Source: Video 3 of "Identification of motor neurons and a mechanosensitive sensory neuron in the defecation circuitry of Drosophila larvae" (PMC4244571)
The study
The authors examine gut movements during defecation in Drosophila larvae and look for neurons connected with them, using Gal4 lines to label, image, silence or activate chosen neurons.

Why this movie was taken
To monitor the activity of the neurons labelled by HGN1-Gal4 in a living, whole-mounted larva. These neurons have cell bodies in the terminal segments of the ventral nerve cord. HGN1-Gal4 drives the calcium indicator GCaMP5, whose fluorescence rises when calcium rises. The larva (third instar according to the methods) lies ventral side up in PBS, lightly pressed under a cover glass to reduce movement, and is imaged by confocal microscopy (20× air objective). It is a single panel in false colour; no colour key is given, but the orange-yellow patches are probably the highest signal. No stimulus is mentioned. Playback is at 6× speed; the frame interval is not stated, and there is no printed clock or scale bar. About half of the frames are duplicates. Slight shifts may be larval movement.

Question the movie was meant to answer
Does the calcium signal in HGN1 neurons change over time in the intact larva, and if so, where and with what time course?

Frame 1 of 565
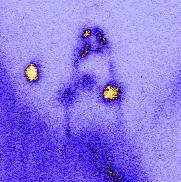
The system is a small set of HGN1-Gal4 neurons, with cell bodies in the terminal segments of the ventral nerve cord, the larval counterpart of a spinal cord. In adult flies this driver labels two to five such neurons, whose axons leave in the posterior nerve and reach the muscles of the hindgut and rectum (PMC3038267); the larval neurons probably have similar targets. A motor neuron that fires admits calcium through voltage-gated channels, and its release of transmitter makes muscle contract, so a rise in GCaMP5 would report probable activity. The larva is intact and unstimulated, so the experiment asks whether these cells become active on their own, and whether they do so together.

At this moment calcium reporting is uneven. A compact group of small, strongly labelled profiles, probably neuropil where HGN1 neurites branch, sits at one end of two faint, roughly parallel tracks, which are probably axon bundles. Two compact, intense bodies, large enough to be cell bodies, lie apart from this group, one beside a track and one well to its side, while two patches between the tracks and along one of them are dim. One frame cannot separate high calcium from high expression or better focus, and the diffuse haze is probably out-of-focus or autofluorescent tissue, so this is only a baseline.

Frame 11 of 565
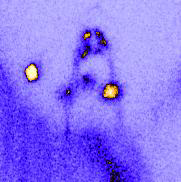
One HGN1 neuron probably fires alone here, during a rise and fall of GCaMP5 signal that affects the whole field. Two frames after the start, a thin process leading from the isolated body and arching beyond the terminal cluster sharpens in a single frame step, and the body swells with it. The tissue haze climbs only slightly in that step, so a general detection change would not pick out this process. The body is therefore probably a neuron with calcium entering along its neurite, and the arch fades again within several frames.

The terminal cluster, both tracks, the two dim patches and the body beside the track brighten more gradually, peak together within a few frames and then fade, leaving the cluster and patches near their starting level. A shared burst could make cell bodies and neurites rise together, since a common excitatory input would open calcium channels in all of them. However, the haze follows the same course, which favours a change in focus or detection over synchronous firing in these structures. Haze from out-of-focus HGN1 processes could still hide a real contribution.

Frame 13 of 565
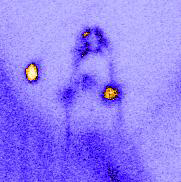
The HGN1 neurons are probably still on the falling side of the shared rise, with no new calcium event. GCaMP5 signal drops further in the terminal cluster, where only one small profile stays clearly high, and the two dim patches lose their bright cores. The body beside the track weakens too, while the one to the side remains brightest and changes least, perhaps because its signal is near the top of the display range.

After firing stops, neurons pump calcium out or into internal stores and GCaMP5 releases its bound calcium, so a fading signal across several cells could be recovery from a common burst. However, the strongest part of the tissue haze fades alongside them and the preparation shifts slightly, so a change of focal depth remains the simpler explanation. The uneven loss within the cluster is too small to show that individual neurons are acting separately.

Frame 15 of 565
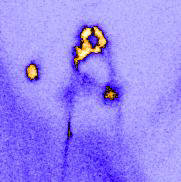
The HGN1 neurons now show their first convincing calcium event shared across the network. GCaMP5 signal in the terminal cluster was still low one frame earlier, then jumped across nearly the whole cluster in a single frame step. One of the two tracks lit up with it, along a stretch well away from the cluster, while the other barely changed. The tissue haze, the two dim patches and the two intense bodies did not rise, and both bodies weakened, so the shared shift in focus or detection I favoured before does not explain this, although the lit track also looks sharper.

The likely cause is a burst of firing that opens voltage-gated calcium channels in several neurites together, through shared input or coupling, and spreads along axons in the lit track. The lit cluster forms a continuous ring with a tail toward that track, as expected if it is largely neurites. Whether gut muscle responds cannot be seen.

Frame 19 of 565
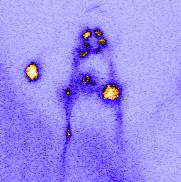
The HGN1 neurons have completed a calcium transient that recruited most of the labelled network and has largely ended. GCaMP5 signal in the terminal ring rose from its early level to near the top of the display range and briefly filled the ring's centre. Both tracks joined, so the one-sided start I described became bilateral, though stronger on one side. The body beside the second track and the dim patches rose about a frame after the ring, while the haze kept fading, supporting neuronal calcium over a focus shift.

The ring has now collapsed to small spots, but the body beside the track is still well above its earlier level. At the peak it tapered into the lit track, so it is probably a cell body on that neurite. In other neurons, calcium decays more slowly in the soma than in a nearby thin dendrite because the soma has more volume (PMC6664352), which would explain this lag. The isolated body also brightened, and its thin arching process showed faintly again, which supports its being an HGN1 neuron drawn into the same burst.

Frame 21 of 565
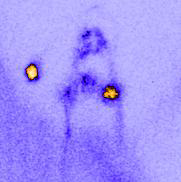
The HGN1 neurons are finishing their recovery, and the neurites return to rest before the body beside the second track. GCaMP5 signal in the terminal ring first fell to one remaining high spot and then lost that too, while the dim patches and the bright point on the first track lost their high cores. The body dimmed steadily but is still well above the display's middle range, which supports the slower somatic clearance I proposed.

With no sign of renewed calcium entry, pumps and exchangers are probably removing the residual calcium, and GCaMP5's own slow unbinding would stretch the decay. The ring is now weaker than in the first frame, but the tissue haze has dimmed since then by a similar fraction, so this lower level is probably optical and does not show that calcium at rest has fallen. The isolated body and the haze also dim slightly within these frames, so part of the latest drop is probably optical rather than neuronal.

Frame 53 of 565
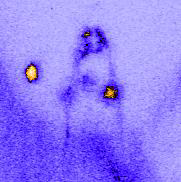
The HGN1 neurons rest after their burst, and no second calcium transient is convincing. The body beside the second track carries on its slow decline to a low point, as expected while pumps clear the last calcium from a large soma, but then partly recovers. The terminal ring follows the same course and regains a few higher spots, with the thin neurite between ring and body becoming clearer.

This recovery is gradual, unlike the abrupt burst, and the isolated body and tissue haze rise with it, so a slow drift in focus or detection is the likelier cause. Low-rate firing that raises calcium slightly remains possible. The patch between the tracks loses its core and stays weak, perhaps because its calcium is still falling while the rest of the field brightens.

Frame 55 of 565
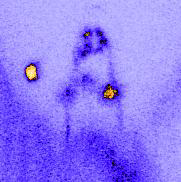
The HGN1 neurons remain at rest, and nothing in these few frames amounts to a second calcium transient. In the terminal ring, GCaMP5 signal only shifts between small spots: one on the side nearer the first track strengthens and then weakens again, without the abrupt, ring-wide rise that marked the burst. The body beside the second track holds its partly recovered level, so calcium entry and removal there are probably close to balance.

The dim patch on the first track gains a small darker core, and the patch between the tracks looks slightly more compact. Calcium could be rising a little in these possible cell bodies, but the change is about as large as the flicker between neighbouring frames, and a slight focus shift would do the same. The quiet after the burst suggests that these neurons fire in discrete episodes, though one burst cannot establish a rhythm.

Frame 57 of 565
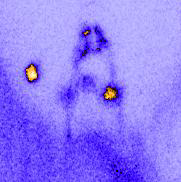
The HGN1 neurons are still at rest, with no second calcium transient. In the terminal ring, GCaMP5 signal stays highest in the same small spot on the first-track side, and the spots at the ring's base become only slightly stronger. Neither track lights up with them, as one did at the start of the burst. That spot's persistence suggests a fixed feature, perhaps a thicker neurite or a site with more indicator, rather than repeated local calcium entry.

The body beside the second track looks slightly fuller, but its peak level barely changes, so its calcium is probably near a resting balance of entry and removal. The dim patch on the first track has already lost the darker core I noted, which argues against a sustained calcium rise there. This frame is also smoother than the one before, so such small differences cannot be assigned to individual neurons.

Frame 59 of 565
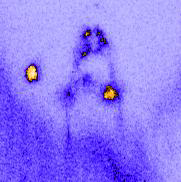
The HGN1 neurons remain at rest, with no second calcium transient. In the terminal ring, GCaMP5 signal strengthens slightly at a few points on the second-track side, while the spot at the base on that same side fades and the persistent first-track spot hardly changes. Renewed firing through shared input should lift the ring together, as it did in the burst, so this patchy exchange is more likely noise or a small shift in which neurites lie in focus. The far stretch of the first track also looks thinner and sharper, which fits a focus shift, although a little calcium entering that neurite cannot be excluded.

The dim patch on the first track regains its dark core, so that core comes and goes without building into a response. The body beside the second track keeps much the same level, suggesting that its calcium is still near balance.

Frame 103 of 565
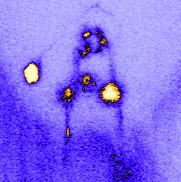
The HGN1 neurons fire two full bursts here, about 26 frames apart, so their activity is recurrent. In the first, GCaMP5 signal saturates the terminal ring, then both tracks, the body beside the second track and both patches about a frame later, with the haze steady. The ring collapses while the patches and body stay raised. Before they recover the ring fires again, and this second burst again carries both tracks, both patches and the body to the top of the display. The ring has now fallen back while the somata remain high.

The patches are probably cell bodies, since they retain calcium like the body beside the track, which has more volume to clear per area of membrane. Between the bursts the ring rises slightly without the tracks, perhaps a weak input that fails to spread. Soon after, the isolated body brightens alone and its process reappears, arching beyond the ring, so this neuron can fire separately. It also joins both full bursts, which supports its being another HGN1 neuron.

The gap between these bursts is half that between the first two, so recurrence is clear but a regular rhythm is not. Some general brightening accompanies the second burst, as the haze rises too.

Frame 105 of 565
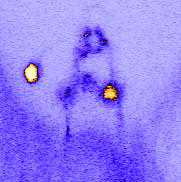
The HGN1 neurons are coming down from their latest bursts, with no new calcium entry visible. GCaMP5 signal falls in step through the terminal ring, which keeps only two small high spots, and through both patches, whose bright cores disappear. The body beside the second track drops from near the display's top to its middle-high range but still outlasts the patches, as expected if it began with more calcium and is clearing it through pumps and exchangers.

This fall is steeper than the body's slow decline after the first of the two recent bursts. The isolated body also shrinks slightly, and the tissue haze fades clearly, especially near the far end of the second track. A focus or detection change is therefore probably speeding up the apparent recovery, and this interval cannot give a reliable calcium clearance rate. The ring's sharp collapse before this general fading still argues for neuronal activity.

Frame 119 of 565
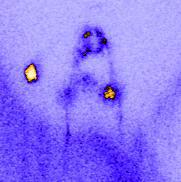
The HGN1 neurons show no new burst here, and the body beside the second track has probably continued to clear calcium. GCaMP5 signal from the ring, tracks, patches and both intense bodies sinks to a shared low and then returns, but the tissue haze follows the same course. The structures keep their shape and position as they dim, so a change in illumination or detection explains this better than firing, calcium clearance or focus.

Once the haze is back to at least its earlier strength, the body remains smaller and weaker than before, and the patches are slightly fainter. That lag fits residual somatic calcium still being pumped out after the bursts. The ring instead regains several small spots, including the persistent one on the first-track side, without a matching surge in the tracks, so fresh calcium entry is not convincing.

The steep fall I noted at the last step was probably the start of this field-wide dip, more than rapid neuronal recovery.

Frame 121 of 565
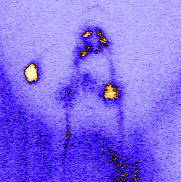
The HGN1 neurons show no clear new burst. GCaMP5 signal climbs over two frame steps in the terminal ring, the body beside the second track and a point far along the first track, but the tissue haze climbs in the same steps, most clearly toward the far end of the second track. A continuing field-wide rise in illumination or detection therefore remains the simplest explanation, and this frame's coarser grain exaggerates the peaks.

Some calcium entry into ring neurites is still possible, since spots on both sides of the ring strengthen. However, the patch between the tracks hardly changes and the first-track patch gains only a tiny core, whereas in the larger bursts both patches rose strongly. If the ring were beginning to fire, it should soon rise ahead of the haze.

The body has regained much of its size and strength, but in about the same proportion as the haze, so this rise says little about whether its calcium is still being cleared.

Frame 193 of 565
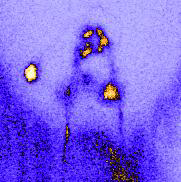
The HGN1 neurons fire another full burst midway through this interval and are back near rest by its end. Just before it, the body beside the second track, both patches and the haze near that track's far end dip together while the ring and tracks hold steady, which looks like a brief tissue movement or focus shift.

GCaMP5 signal in the terminal ring then jumps within two frame steps and saturates, filling the ring's centre. Both tracks follow as far as they can be seen, with the body and both patches about a frame later, while the haze rises only slightly, so a detection change cannot explain the response. The isolated body brightens last, one to two frames after the ring, and its arching process stands out, which again fits an HGN1 neuron recruited into the burst.

The ring collapses within about seven frames, the patches fade more slowly, and the body and isolated body take longest to fall, consistent with slower calcium removal from larger compartments. The ring's rise at the last step did not lead directly into this surge, which supports a field-wide cause for it. Repeated recruitment of the patches and body strengthens their identification as HGN1 cell bodies.

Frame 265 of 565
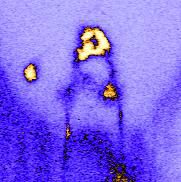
The HGN1 neurons fire a strong burst early in this interval, recover, and are now entering another about 60 frames later. In the first, GCaMP5 signal fills the terminal ring and then runs along both tracks to the edge of view. The body beside the second track and the first-track patch follow within about a frame, and each tapers into its own track, so they are probably a left-right pair of HGN1 cell bodies. The ring then collapses while the cell bodies fall more slowly, the same neurite-before-soma recovery as in earlier bursts.

The ring has now lit again on both sides in a single frame step, but the tracks gain only modestly, the body barely rises and the patches stay dim. This is probably the early phase of a burst, with calcium rising in the neurites before the somata. The haze does not rise with the ring, so detection or focus cannot explain the surge.

The isolated body brightened with the first burst, with its process arching beyond the ring, and has been fading steadily ever since. Its present low level is therefore slow recovery, which fits an HGN1 neuron that clears calcium slowly or keeps firing for longer.

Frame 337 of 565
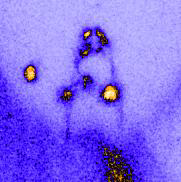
The HGN1 neurons complete the burst that was starting at the last step, and their cell bodies respond after the neurites. GCaMP5 signal fills the terminal ring over the next two frames and runs the length of both tracks while the body beside the second track swells to the display's top. The first-track patch peaks a frame later, and the isolated body brightens after that. This confirms my early-phase reading: the thin neurites load first, and calcium then builds up and clears more slowly in the larger somata. As they fade, the isolated body and its arching process brighten a second time without a burst in the ring, so this neuron again acts partly on its own.

After the body has sunk to a low, it and both patches step up together over about two frames and stay high to the end. In the same frames the tracks and the isolated body step down, the ring weakens slightly and the haze hardly changes. Such opposite, lasting steps are best explained by a shift in focal depth toward these somata. A further burst is unlikely, since the ring shows no surge and somatic calcium would decay; sustained somatic calcium entry cannot be fully excluded.

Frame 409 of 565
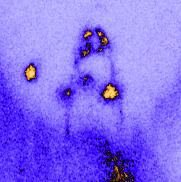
The HGN1 neurons fire one burst at the start of this interval and then return to rest. The tissue shifts slightly as it begins, since both patches and the haze near the second track's far end dip for a frame or two. GCaMP5 signal in the terminal ring jumps on both sides in the same step and fills its centre. Both tracks and the body beside the second track follow within about a frame, the first-track patch a little later, and then the isolated body. The ring collapses within about five frames, while the cell bodies fade over tens of frames, so neurites again lead somata in both rise and recovery.

Some way into that decline the ring rises weakly for a few frames, with a slight response in the first-track patch and none in the tracks. A small input that does not spread along the axons could cause this.

The patch between the tracks hardly rises with the burst, so its membership in the network is less certain than that of the pair along the tracks. The haze over most of the field stays steady, so detection does not explain the burst. The isolated body rises with it and then declines slowly, which strengthens its link to the network.

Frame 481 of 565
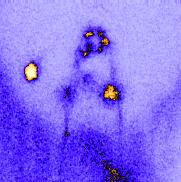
The HGN1 neurons stay near rest for most of this interval, the longest quiet period so far, then fire a full bilateral burst and recover. GCaMP5 signal saturates around the terminal ring and runs down both tracks while the haze does not rise, so firing probably recruits both sides through shared input or coupling. The body beside the second track and the first-track patch follow the ring by about a frame. The patch, dim at rest, reaches its highest level yet and matches its partner, supporting the left-right pair of cell bodies. The tracks light no more strongly than in earlier bursts, so this one stands out mainly in that soma. The patch between the tracks brightens more briefly.

The ring, both tracks and the first-track soma are back at or below their pre-burst levels, and the second-track soma is almost there. The somata outlasted the ring as before, but their last fall was abrupt and shared with the patch between the tracks and nearby haze, so a small tissue shift probably hurried it.

The isolated body brightens with the burst, its process arching beyond the ring, and then declines slowly. That course fits a slowly recovering HGN1 neuron.

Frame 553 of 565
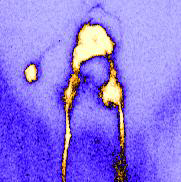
The HGN1 neurons stay at rest for nearly the whole interval, then fire a burst. Beforehand the terminal ring stays at separate spots, apart from a weak rise lasting a few frames that does not reach the tracks, and no gradual build-up leads into the burst. The somata dip once together with nearby haze and return, which looks like a brief tissue shift. GCaMP5 signal then lights the ring on both sides in one frame step, fills its centre, and runs down both tracks as far as they can be followed. Intense firing, probably through shared input or coupling, would open calcium channels throughout the neurites on both sides. The haze does not rise with them, which excludes a general detection change.

The ring again leads: the tracks and the body beside the second track follow about a frame later, and the first-track soma later still, reaching less than in the previous burst. The patch between the tracks gains only a tiny core, which weakens its identification as a consistently recruited HGN1 cell body.

The isolated body had been fading, as slow recovery would predict, and brightens about two frames after the ring as its faint arching process becomes visible. This delay, repeated across bursts, supports a neuron recruited after the ring.

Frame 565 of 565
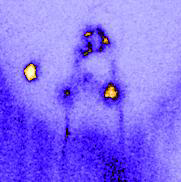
The HGN1 neurons stop firing and recover, with neurites returning to rest well before somata. GCaMP5 signal in the saturated terminal ring reopens around its centre and falls to separate spots within about five frames, then barely changes. Both tracks collapse just after it, with one point far along the first track fading more slowly, perhaps a thicker neurite. The soma beside the second track declines steadily and is still raised at the end, while its first-track partner shrinks to a tiny core. With haze nearly constant, this order favours calcium extrusion that is faster in thin neurites over a focus change.

The isolated body peaks a few frames after the ring, then declines only slowly as its faint process fades. The same order followed earlier bursts, so it is probably an HGN1 neuron recruited with the network, though it also brightened alone at times.

The movie thus shows nine network-wide, largely bilateral bursts without added stimulus, at intervals of about 26 to 126 frames; their link to gut contraction is not visible here.

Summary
HGN1-Gal4 neurons form a network at the end of the ventral nerve cord: a terminal ring, probably neurites, joined to two tracks that each carry a probable cell body. An isolated body with a thin process arching beyond the ring is probably another HGN1 neuron. GCaMP5 reports calcium that probably enters when these neurons fire. Field-wide changes (a rise and fall in frames 1–13, a dip around 113) were probably optical. Nine network-wide bursts began at frames 15, 70, 96, 147, 205, 265, 339, 465 and 550, about 26 to 126 frames apart, each keeping the ring high for only about 4 to 7 frames. Both tracks and both paired cell bodies joined every burst, though unequally, and the isolated body brightened with each one. The ring rose first and collapsed first, while cell bodies stayed raised, as expected if thin neurites clear calcium faster. Shared input or coupling probably recruits the two sides together.

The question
Yes: calcium in HGN1 neurons rises and falls repeatedly in the intact, unstimulated larva. The movie answers this clearly for whether and where, and in frames for time course. The ring jumps within one frame step (for example at 15, 265 and 339) while the haze does not rise with it, which argues against a focus or detection change. The soma beside the second track follows about a frame later and falls to half its rise 1 to 9 frames after the ring. The isolated body rises about one to two frames after the ring and declines slowly. Durations in seconds cannot be given without a frame interval. Some slow or stepped changes, such as the lasting somatic step near 304, are probably optical, and any link to gut contraction is unseen.

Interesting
First, calcium rises in the ring before the cell bodies in all nine bursts. This could mean entry starts in neurites, that larger somata fill more slowly, or that some ring neurites belong to other neurons. I am fairly sure of the order, not of its cause. Single-cell labelling with faster imaging would test it.

Second, the network need not act as one. The isolated neuron and its process brighten outside the bursts (frames 3, 89–90, and again at 275), and the ring shows weak rises that do not reach the tracks (86–87, 359–362, 511–515). Separate inputs or a threshold for axonal spread could explain this. I am fairly sure of the events, and the cause is a guess. Voltage imaging would help.

Third, bursts come about 50 to 60 frames apart early on, with one extra burst at 96, and then 74 to 126 frames apart. This could reflect a local rhythm generator, sensory feedback from the gut, or a tiring preparation. A companion recording of PDF and HGN1 neurons together also shows recurrent bursts, and its caption describes signal passing from PDF to HGN1 neurons, so PDF neurons could be the shared input. Imaging the isolated nerve cord, and hindgut movement alongside calcium, would help.

